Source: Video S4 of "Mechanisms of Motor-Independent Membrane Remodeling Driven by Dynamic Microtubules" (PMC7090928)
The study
The authors mix purified parts without cells: giant unilamellar vesicles (GUVs), microtubules growing from stabilized seeds fixed to glass, the end-binding protein EB3, and His-GFP-MTLS, a protein that attaches to the vesicle lipid and can bind EB3 and microtubules. They ask whether this minimal set can reshape membrane without motor proteins.

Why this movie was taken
It is part of the close-up description of single membrane-microtubule contacts. Red is both the vesicle membrane (Rh-PE lipid) and mCherry-EB3, so colour alone does not separate them; green is His-GFP-MTLS; cyan is SiR-tubulin (microtubules). Exact protein concentrations are not stated for this movie. TIRF microscopy at 30 °C, channels taken in sequence; legend interval 3 s; printed clock 0 to 600 s. The legend describes a left view (membrane and proteins) and a right view (microtubules), but the frames appear to show one merged panel. Scale bar 2 µm according to the legend.

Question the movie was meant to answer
How do the vesicle membrane and His-GFP-MTLS behave over time where the vesicle meets dynamic microtubules?

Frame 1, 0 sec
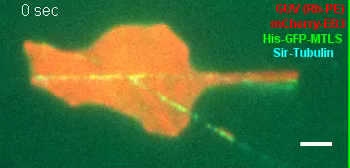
This reconstituted system asks whether microtubules can deform membrane without motors. His-GFP-MTLS attaches to the vesicle lipid through its His tag and binds EB3, which in other work concentrates at growing microtubule ends and binds the older lattice more weakly. Many weak, renewable bonds could thus let membrane spread along a microtubule, follow a growing tip, or be drawn back during shrinkage. Membrane tension and the cost of bending oppose this.

The vesicle is already deformed at the start. Its broad, angular contact area suggests that it lies flattened near the glass, its corners probably held by adhesion or by microtubules. Beneath it, His-GFP-MTLS concentrates along two straight tracks that meet at an angle, as expected if microtubules gather the membrane-bound linker. A blunt-ended membrane extension about 6–7 µm long continues the line of one track. The linker lies partly alongside it, though sequential channel capture could create that offset if the extension moved.

The other track continues beyond the vesicle edge, carrying separate linker patches. One includes Rh-PE/mCherry-EB3 signal, so it could be an EB3-rich microtubule end or a bit of membrane. A single frame cannot show whether either structure is growing, pulling or stationary.

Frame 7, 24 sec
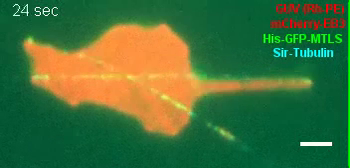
The membrane extension is lengthening while the rest of the vesicle outline holds. Its end advances about 0.8–0.9 µm in 24 s, roughly 2 µm/min and apparently faster in the second half. That pace is plausible for microtubule growth with EB3 in other in vitro work, so the membrane is probably following a growing end. His-GFP-MTLS is now enriched at the tip, where renewable bonds to EB3 could hold membrane to the newest lattice. No SiR-tubulin is seen ahead of the tip, which argues against spreading along a longer, existing microtubule, although a lattice held away from the glass could be missed.

The extension also swings sideways, so it is not fixed to the glass along its length. The linker offset changes with this motion, supporting sequential capture as its cause.

Under the vesicle, the oblique linker track now shows clearly beyond the junction toward the opposite edge. Its microtubule either grew, came closer to the glass or gathered more linker. The patch outside the vesicle stays put, arguing against a steadily growing end there.

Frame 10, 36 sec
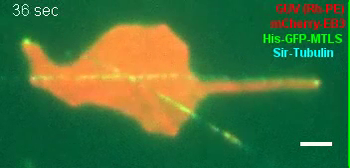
The vesicle's outline is now changing in two places: the membrane lets go of one edge while its long extension keeps growing. The edge beside a pinned corner retreats about 0.8 µm within 12 s into a smooth concave arc, leaving that corner as a narrow horn. His-GFP-MTLS brightens at the horn's tip, but no SiR-tubulin line runs along the horn, so glass adhesion or a microtubule above the imaged layer could equally hold it. The arc suggests tension pulling in membrane that has unbound. The oblique track's far end fades here and a faint spot remains outside, so membrane probably detached from that microtubule or it shortened.

The extension gains about 0.5 µm, roughly 2.5 µm/min, with linker still at its end and no SiR-tubulin ahead, supporting tip-following. Its pull may have helped drive the retreat.

The outside patch shifts outward 0.3–0.4 µm together with a smaller neighbour, and the vesicle edge on this track moves slightly outward too. This joint movement suggests that the lattice slid lengthwise, though shifting linker could look similar.

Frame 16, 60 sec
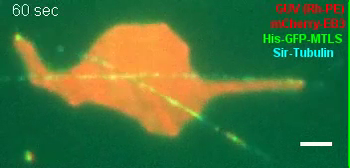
The long extension keeps growing and then recoils, while the opposite horn is drawn out. The extension gains about 0.4 µm by 48 s with nothing ahead of it, then loses about 1.4 µm by 60 s, at least 7 µm/min on average. SiR-tubulin now lies beyond the retracted end, reaching about where the membrane tip stood at 48 s. The microtubule therefore survived, and the membrane lost its hold and slipped back along it, presumably under tension.

The horn lengthens about 0.6 µm and narrows, with His-GFP-MTLS still at its tip. This steady advance makes fixed glass adhesion unlikely, but no SiR-tubulin is seen along the horn or ahead of it, so a growing microtubule is only one possible cause. Meanwhile the concave edge withdraws nearly to the straight linker track, which may resist further retreat.

The oblique track again reaches the far vesicle edge, so its earlier fading was probably fluctuating linker or microtubule height rather than lasting detachment. The near vesicle edge moves outward along it about 0.35 µm, and the outside patch shifts slightly the same way. Beyond the patch, a faint line now extends about 1 µm farther, consistent with a microtubule growing without membrane; the patch is therefore probably not its end.

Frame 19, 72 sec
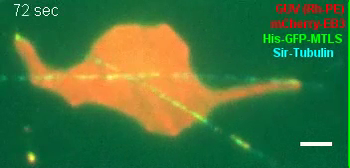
The long extension is now held mainly at its end. Its base has swung about 1 µm toward the oblique track, leaving the tube slanted, while a straight SiR-tubulin line with a few linker spots still runs from the vesicle edge past the tube's tip, reaching about 1.6 µm beyond it. The membrane has thus slipped back along a microtubule whose end is still close to where the tube once reached. The tip moves only about 0.25 µm, so the recoil has nearly stopped. His-GFP-MTLS concentrates along roughly the last 1–2 µm, where renewed bonds to the lattice or its EB3 probably resist tension. The freed shaft is presumably taking a shorter path into the relaxing vesicle.

The opposite horn stalls, its linker-rich tip still in place. At the oblique track, the far vesicle edge withdraws about 0.6 µm while the near edge advances 0.3–0.4 µm. The outside patch shifts outward by about the same amount as the near edge, so membrane and patch may be riding on a lattice that slides lengthwise. The smaller neighbour moves little, which leaves linker redistribution possible.

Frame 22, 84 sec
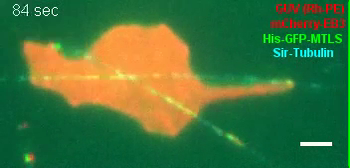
The pulled-out horn gives way, and its membrane spreads into a broad flap. Its outer corner gives up only about 0.5 µm, but its inner side widens and the neighbouring bay partly refills. His-GFP-MTLS disappears from the horn's outer tip, and a bright spot appears about 2.5 µm away at the flap's inner corner, with faint linker and some SiR-tubulin signal bridging from there toward the oblique track. The anchoring bonds probably failed or relocated as the membrane gained a hold along that microtubule, perhaps an extension of the oblique one. With 12 s between views, I cannot tell whether the linker cluster slid there or formed anew, or whether the microtubule swung or shortened. The refilling shows that the straight track was not a lasting barrier.

On the opposite side, the vesicle edge withdraws 0.5–0.7 µm along the oblique track, and the outer patch moves back by a similar distance, as does linker under the vesicle. Membrane and microtubule thus probably slid inward together. The long tube shortens about 0.45 µm at its still linker-rich tip, while SiR-tubulin still extends about 2 µm ahead of it: the membrane is still slipping along a standing microtubule.

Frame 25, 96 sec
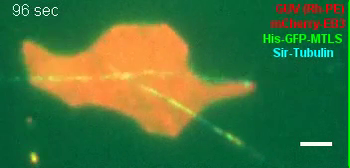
The long tube collapses again, this time with its microtubule. Its tip retreats about 2.4 µm in 12 s, or 12 µm/min on average, and all SiR-tubulin that lay beyond it disappears. The lattice end has therefore fallen back at least 4.5 µm in this step, more than 20 µm/min, and caught up with the membrane. Depolymerization is the likeliest cause, although a microtubule lifting away from the glass could look similar. During the earlier recoil the lattice stayed standing ahead of the membrane, so that was slippage; now the support itself is going. His-GFP-MTLS and SiR-tubulin are both present near the retracting end, so membrane may be holding on to lattice that is disappearing beneath it.

Across the vesicle, the oblique track's inner stretch vanishes back past the junction, along with the linker spot at the flap's corner. The flap's edge relaxes into a smooth arc, as expected if tension rounds membrane that has lost its support. That microtubule end probably shortened too, or left the glass or shed linker. The outside patch barely moves, so the opposite part of this track survives.

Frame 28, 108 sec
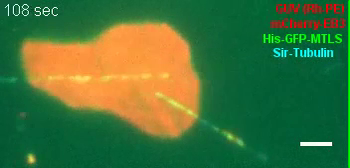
The long tube has gone completely, its membrane merging back into the vesicle. The former tip lay about 3.5 µm beyond the new edge, so retraction averaged at least 17 µm/min. The track that led into the tube now ends roughly 2 µm inside that edge in both His-GFP-MTLS and SiR-tubulin, with nothing left outside. An end falling back past the membrane strengthens the case that the microtubule depolymerized and removed the tube's support. Linker unbinding alone would have left tubulin behind, but the lattice lifting off the glass could look similar.

Tension then rounds the unsupported side into a convex front, and the bay beside the old horn fills by about 0.8 µm, probably as returned membrane redistributes over the contact area. The oblique track's inner end shortens another 1.2 µm or so, continuing its earlier loss, yet the membrane there does not collapse. Its outer part still carries linker patches outside the vesicle. Microtubule contact alone therefore need not make a tube; a suitably held or advancing end may also be required.

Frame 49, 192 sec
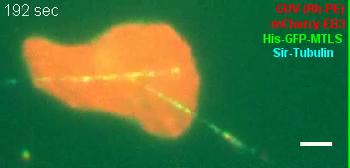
Dynamic instability is now probably remodelling the microtubules while the vesicle stays almost still. The straight track, which had led into the lost tube, first shortens another 2 µm or so in 12 s, about 10 µm/min. It then switches to steady regrowth, gaining about 2.7 µm by 192 s, or 2.3 µm/min. SiR-tubulin and His-GFP-MTLS ends retreat and advance together, and the advancing end is often richer in linker than the lattice behind, as expected if linker follows EB3. Fast loss followed by slow growth resembles depolymerization and rescue, strengthening the idea that the earlier tube lost its microtubule.

The oblique track's inner end also retreats briefly, then regrows, its faint linker reaching the straight track. Outside the vesicle, this track's far end withdraws and later re-extends; about 0.5 µm of the withdrawal is the whole track shifting inward with its patch and the vesicle edge. A faint Rh-PE/mCherry-EB3 spot sits near that end even during withdrawal, so it is no clear sign of growth.

No new tube forms. The regrowing straight track swings slightly sideways and still ends about 1.3 µm inside the edge, so it has not yet tested that membrane. The bay beside the old horn only fluctuates, suggesting that membrane forces there are near balance.

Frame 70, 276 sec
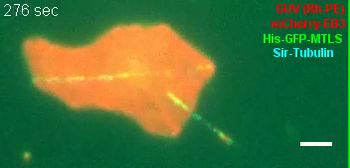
The regrowing straight microtubule has now probably reached the membrane edge and begun pulling it out again, the test that was still pending. Its linker-marked end advances at about 1.5–2 µm/min and meets the edge near 216 s. For the next 12 s or so the membrane barely responds, then from 240 to 276 s it is drawn about 0.9 µm into a sharp corner. His-GFP-MTLS brightens at that corner, and neither linker nor SiR-tubulin is seen ahead, which favours membrane following a growing tip over spreading along an existing track. The straightened sides suggest tension focused on a point; no tube has formed yet.

Meanwhile the oblique microtubule loses both visible ends: its inner end falls back about 2.4 µm between 240 and 264 s, and the faint line beyond the outer patch disappears. The surviving middle could contain a stable seed. Along this track the membrane bulges about 0.4 µm by 228 s, then withdraws about 0.7 µm by 240 s. The outside linker patches shift outward and back by similar amounts in the same two steps, so the edge probably rides on a lattice sliding lengthwise rather than losing its hold on a still one.

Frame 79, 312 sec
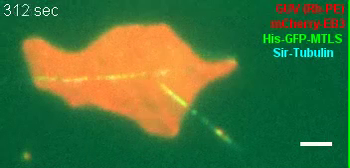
The straight microtubule is probably now winning against membrane tension, because the corner it was pulling has become a tapered extension. The tip advances about 1.5 µm in 36 s, rising from roughly 1.5 µm/min at first to about 3 µm/min by 312 s. Both flanks turn concave, as expected when a local pull draws membrane into a neck; a narrow tube has yet to form. His-GFP-MTLS stays near the tip, with no linker or SiR-tubulin seen ahead, while the lattice behind shows little linker until well inside the vesicle. This again favours tip-following, and the speed-up could mean faster polymerization or easier membrane supply.

The vesicle edge along the oblique track withdraws about 0.6 µm between 288 and 300 s, and the outer patch moves inward about 0.35 µm in the same step. The track and the membrane bound to it therefore probably slid inward together, perhaps drawn by tension from the growing neck. The microtubule's inner end gains about 1 µm by 300 s, roughly a third of it from this shift, then pauses. Faint signal again reaches beyond the outer patch, so the patch does not mark the outer end.

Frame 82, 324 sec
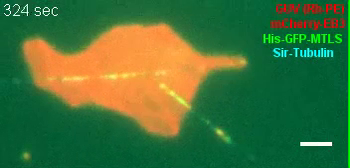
The pulled neck has now become a tube. Its sides run nearly parallel for about 2.5 µm and meet the vesicle at a sharper shoulder, so the tube that had yet to form is now present. The tip gains about 0.6 µm, keeping the earlier pace near 3 µm/min. Much of the tube therefore comes from the tapered flank nearest the oblique track collapsing inward. Tension probably drew that membrane back into the vesicle once the load was focused at the end. His-GFP-MTLS remains at the tip, now near its axis, with none clearly ahead, again favouring attachment to a growing microtubule end.

At the opposite edge, linker fades from the last stretch of the straight track, while a faint SiR-tubulin signal shows about 1 µm outside. The microtubule thus continues there beyond the membrane without drawing it out. The oblique microtubule's inner end barely changes. Faint signal reaches farther beyond its outer patch, possibly growth, although the membrane does not follow.

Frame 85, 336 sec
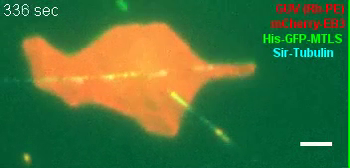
The tube keeps lengthening, probably still driven by microtubule growth. Its tip gains 0.5–0.6 µm in 12 s, close to the previous pace, so membrane tension has not yet stalled it. The tube also swings about 0.4 µm toward the oblique track, so its shaft is not fixed to the glass. A streak carrying both SiR-tubulin and linker now marks the tube's root, showing that a microtubule does run from the vesicle into this tube. His-GFP-MTLS is weaker at the tip and off-centre. The tip attachment may be thinning as linker binds older lattice, but the swing combined with sequential channel capture could also shift or dim the tip signal.

At the opposite edge, linker again fills the last stretch of the straight track, and a faint SiR-tubulin line runs almost 2 µm outside, so the microtubule clearly continues beyond the membrane there.

The oblique microtubule's inner end falls back about 0.8 µm, and the faint signal beyond its outer patch disappears, suggesting shortening at both ends. The nearby membrane barely responds.

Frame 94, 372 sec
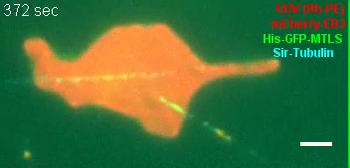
The growing tube is probably loading the vesicle enough to peel weakly held membrane from its far side. The tube's tip advances about 1.5 µm in 36 s, close to 2.5 µm/min throughout, so microtubule growth still outpaces the tension resisting it. The tube also swings back, away from the oblique track. His-GFP-MTLS stays weak at its tip and fades at its root, so the linker there is no longer a clear sign of tip attachment.

At the opposite end, the bay beside the old horn refills slightly by 348 s, then deepens about 0.5 µm by 372 s. The horn's outer flank also caves in, leaving a blunt finger whose corner hardly moves and is probably still anchored. Linker rims the retreating edges, either left behind or showing where membrane lay moments earlier in the channel sequence.

The oblique microtubule's inner end regains roughly 0.5 µm while the lattice swings about 10° around its outer patch, suggesting that glass attachment lies near that patch.

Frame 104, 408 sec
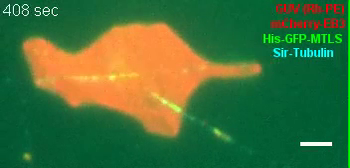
The tube first keeps growing, then gives way, and membrane returns to the vesicle. Its tip gains about 0.4 µm by 384 s, then retreats roughly 0.7 µm by 396 s and 0.8–0.9 µm more by 408 s, or about 4 µm/min. That average is much slower than the earlier collapses, so the membrane may be slipping against renewing bonds. Microtubule shrinkage remains possible: no linker or SiR-tubulin is exposed ahead of the tip at 408 s, unlike during the first tube's slippage.

Most signal, His-GFP-MTLS and SiR-tubulin alike, also leaves roughly 2 µm of the straight track behind the tube by 396 s, leaving spots near the tube root. Yet the tube persists well beyond that apparent end, so the intervening lattice has probably lifted off the glass. A vanished stretch of track is therefore weak evidence for depolymerization by itself.

As the tube shortens, the bay refills about 0.5 µm and the horn's outer flank fills out, consistent with reduced pulling. The oblique microtubule's inner end grows about 0.8 µm by 396 s, then stalls or slips back slightly.

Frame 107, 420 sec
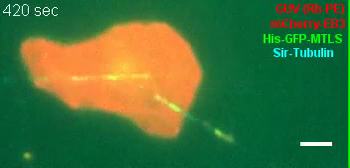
The long tube finally collapses, and its membrane is reabsorbed into the vesicle. Its tip lay about 3.7 µm beyond the new edge, so retraction averaged at least 18 µm/min, much faster than the preceding retreat and similar to the first complete collapse. The slow phase was therefore probably a failing hold, and membrane tension then pulled the tube in once that hold gave way.

No linker track remains where the tube stood, and the spots at its root are gone, so lasting slippage along a visible microtubule is unlikely. Lattice loss is favoured, though a microtubule lifting off the glass would look similar. The straight track's linker-marked end, now about 3.3 µm inside the edge, has advanced some 0.7 µm, which could be regrowth or linker rebinding to existing lattice.

The concave flanks become a blunt convex front and the opposite bay fills by about 0.5 µm, consistent with released load and returned membrane. The oblique track's outer patch and nearby corner barely move, so this relaxation leaves that contact intact.

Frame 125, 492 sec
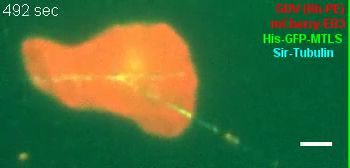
The straight microtubule has probably been rescued and is growing back beneath a nearly quiet vesicle. Its end first falls back 0.6–0.9 µm in 12 s, so the gain by 420 s was not lasting, then advances about 3 µm over the next 60 s, roughly 3 µm/min. From 468 s a separate spot carrying both His-GFP-MTLS and SiR-tubulin leads this advance, with dimmer track behind it. The polymer itself therefore reaches farther, which argues against linker merely refilling lattice already in view; lattice settling back toward the glass could look similar. The end is still 0.8–1 µm inside the edge, so it has yet to load the membrane.

The oblique microtubule's outer end probably grows too: faint signal, mostly SiR-tubulin, reaches about 3 µm past the outer patch by 480 s, then gains roughly 0.5 µm in 12 s, without a membrane tube. The patch and the vesicle edge on this track shift outward together, by about 0.3 µm at 432 s and again between 480 and 492 s, when the edge bulges and the neighbouring corner rounds off. Membrane there probably rides on a sliding lattice.

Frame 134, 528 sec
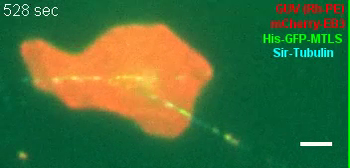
The regrowing straight microtubule has probably reached the vesicle edge and begun a third pull on this membrane. Its leading His-GFP-MTLS spot closes most of the remaining gap by 504 s while the edge there stays put. Only once linker reaches the edge does membrane move, advancing about 0.5 µm by 516 s and another 0.4–0.5 µm by 528 s, or a little over 2 µm/min. This repeats the earlier sequence of end arrival and then deformation, strengthening the case for tip-driven pulling. The corner sharpens and its flank toward the oblique track turns concave, but no tube has formed. Linker at the corner is faint, with none seen ahead.

The bulge along the oblique track gains about 0.3 µm by 504 s, then withdraws about 0.45 µm as the new corner advances. The outer patch makes the same excursion, about 0.45 µm out and 0.4 µm back. The bulge therefore probably follows a microtubule sliding lengthwise rather than a passing hold on a still lattice. The bay beside the old horn also deepens about 0.4 µm, mainly after 516 s. Membrane at both sites may be drawn toward the new pull.

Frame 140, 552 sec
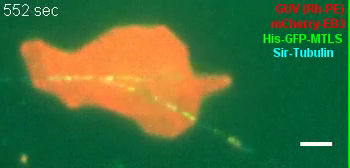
The third pull has now produced another tube, repeating the sequence of end arrival, sharpened corner and tube. The tip advances about 0.5 µm by 540 s and 0.7–0.8 µm more by 552 s, near 3 µm/min, so a growing microtubule is probably still outpacing membrane tension. The corner only becomes more concave at first. Its flank away from the oblique track then collapses inward by more than 1 µm, leaving a tapered tube roughly 2 µm long that has swung toward the oblique track. As before, much of the shape change is flank membrane withdrawing around a held tip. Only faint His-GFP-MTLS marks that tip, and neither linker nor SiR-tubulin is seen ahead.

Linker also fades behind the tube, again showing that a visible track is a poor guide to support; the lattice may have lifted off the glass.

The oblique microtubule's linker now reaches the straight track, consistent with inner-end regrowth. The vesicle edge on that track advances about 0.4 µm while the outer patch shifts outward about 0.3 µm, so the edge again moves with the microtubule and probably rides on it.

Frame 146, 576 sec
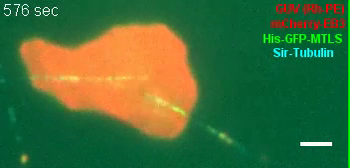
The third tube grows briefly, then collapses, completing another cycle of pull and relaxation. Its tip gains about 0.45 µm by 564 s, a little over 2 µm/min, while the opposite bay deepens slightly, again probably feeding the pull. By 576 s the tube is gone; its tip lay about 2.6 µm beyond the new edge, so retraction averaged at least 13 µm/min. The edge becomes bluntly convex and the bay refills about 0.45 µm, as expected once the load is released.

The straight track's linker now ends about 3 µm inside the edge, with neither linker nor SiR-tubulin exposed outside. Microtubule depolymerization is again favoured, though detachment followed by lattice lifting off the glass remains possible.

The oblique track's inner linker falls back about 2.4 µm. Its outer patch shifts inward 0.6–0.7 µm in total, most of it by 564 s, and the vesicle edge it crosses withdraws about 0.3 µm by 564 s and 0.45 µm in all. Inner linker spots move the same way, so microtubule sliding with its bound membrane is likely. A faint Rh-PE/mCherry-EB3 spot farther out appears by 564 s, then stays put, giving no evidence of continued growth.

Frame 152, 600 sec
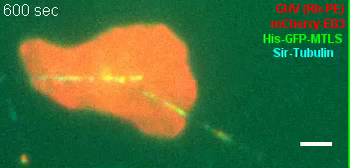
The vesicle stays nearly still after the third collapse, with its edge shifting only slightly, while the microtubules beneath it probably keep turning over. The straight track's linker-marked end first falls back about 0.8 µm by 588 s, then regains 0.4–0.5 µm by 600 s. This suggests another shrinkage followed by rescue, though so short a gain could be linker rebinding. The end remains more than 3 µm inside the edge, so it cannot yet load that membrane.

His-GFP-MTLS also brightens behind this end, within a diffuse glow that moves about 1 µm along the track and across to its other side. Free lattice growth would not look like this; a mobile linker-rich patch of membrane, or a cluster slightly out of focus, is likelier.

The oblique track's inner end barely changes. Its outer Rh-PE/mCherry-EB3 spot nearly disappears by 600 s, consistent with EB3 loss or end shortening, and no membrane follows. Across the movie, sustained deformation thus accompanies a linker-marked end reaching the edge, not simply contact with a track.

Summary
In this cell-free system, His-GFP-MTLS is anchored to the vesicle lipid and can bind EB3 and microtubules. Many weak, renewable bonds can therefore couple membrane to a microtubule end while tension pulls it back.

A tube already present at 0 s grew at about 2 µm/min with no tubulin ahead of it. By 60 s it had recoiled along a microtubule that stayed standing ahead of the membrane until 84 s. That lattice vanished by 96 s, and the tube was gone by 108 s. The straight track shortened, regrew at about 2.3 µm/min and met the edge near 216 s. The membrane sharpened from 240 s, tapered by 312 s and formed a tube by 324 s, which grew until 384 s, slipped, and had collapsed by 420 s. A third cycle began around 504–516 s, made a tube by 552 s and collapsed by 576 s.

Growth was slow (about 2–3 µm/min) and full collapses were fast (at least 13–18 µm/min). This resembles dynamic instability working against membrane tension.

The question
The movie answers partly. Where a linker-marked end reached the edge, membrane followed as a corner, then a tube, and later returned to the vesicle (216–420 and 504–576 s). SiR-tubulin can be partly separated from linker in the merge: it ends with the linker in the regrowing track and enters the second tube's root, and none is seen ahead of advancing tips. Beside and beyond the first tube at 72–84 s the line is mainly microtubule, not linker. His-GFP-MTLS often marked advancing tips, but it faded from some tubes before they collapsed.

Tip-following is thus the best reading of all three tubes' growth. It is not proven: EB3 shares a channel with membrane, new images come only every 12 s with channels in sequence, and lattice away from the glass can be missed. One vesicle without a control cannot show that the linker is required.

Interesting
1. Along the oblique track, which crosses the edge throughout, the membrane made only small bulges, and these moved in step with the linker patch outside (72–84, 228–240, 300, 504–564 s). The edge probably rides on a microtubule that slides lengthwise; which drives which is unknown. Tube formation may need an end that meets the membrane from inside. I am confident of the joint motion, moderately of the rest. Marked seeds and separate tubulin images could test both.

2. Tubes failed in two ways. The first slipped while its lattice still stood (60–84 s), then lost the lattice (96 s). The second retreated at about 4 µm/min to 408 s with nothing exposed ahead, then at 18 µm/min or more. Bond failure and depolymerization may thus act in turn. The first case is clear; the second is not. Faster imaging with stabilized microtubules could separate them.

3. Membrane at the opposite bay withdrew during pulls and refilled after collapses (372, 420, 576 s), while the imaged membrane area stayed within a few percent. Tension may couple distant contacts, with weakly held membrane feeding the tube. I am fairly confident of the timing, less of the cause. Controlled glass adhesion or micropipette tension could test it.

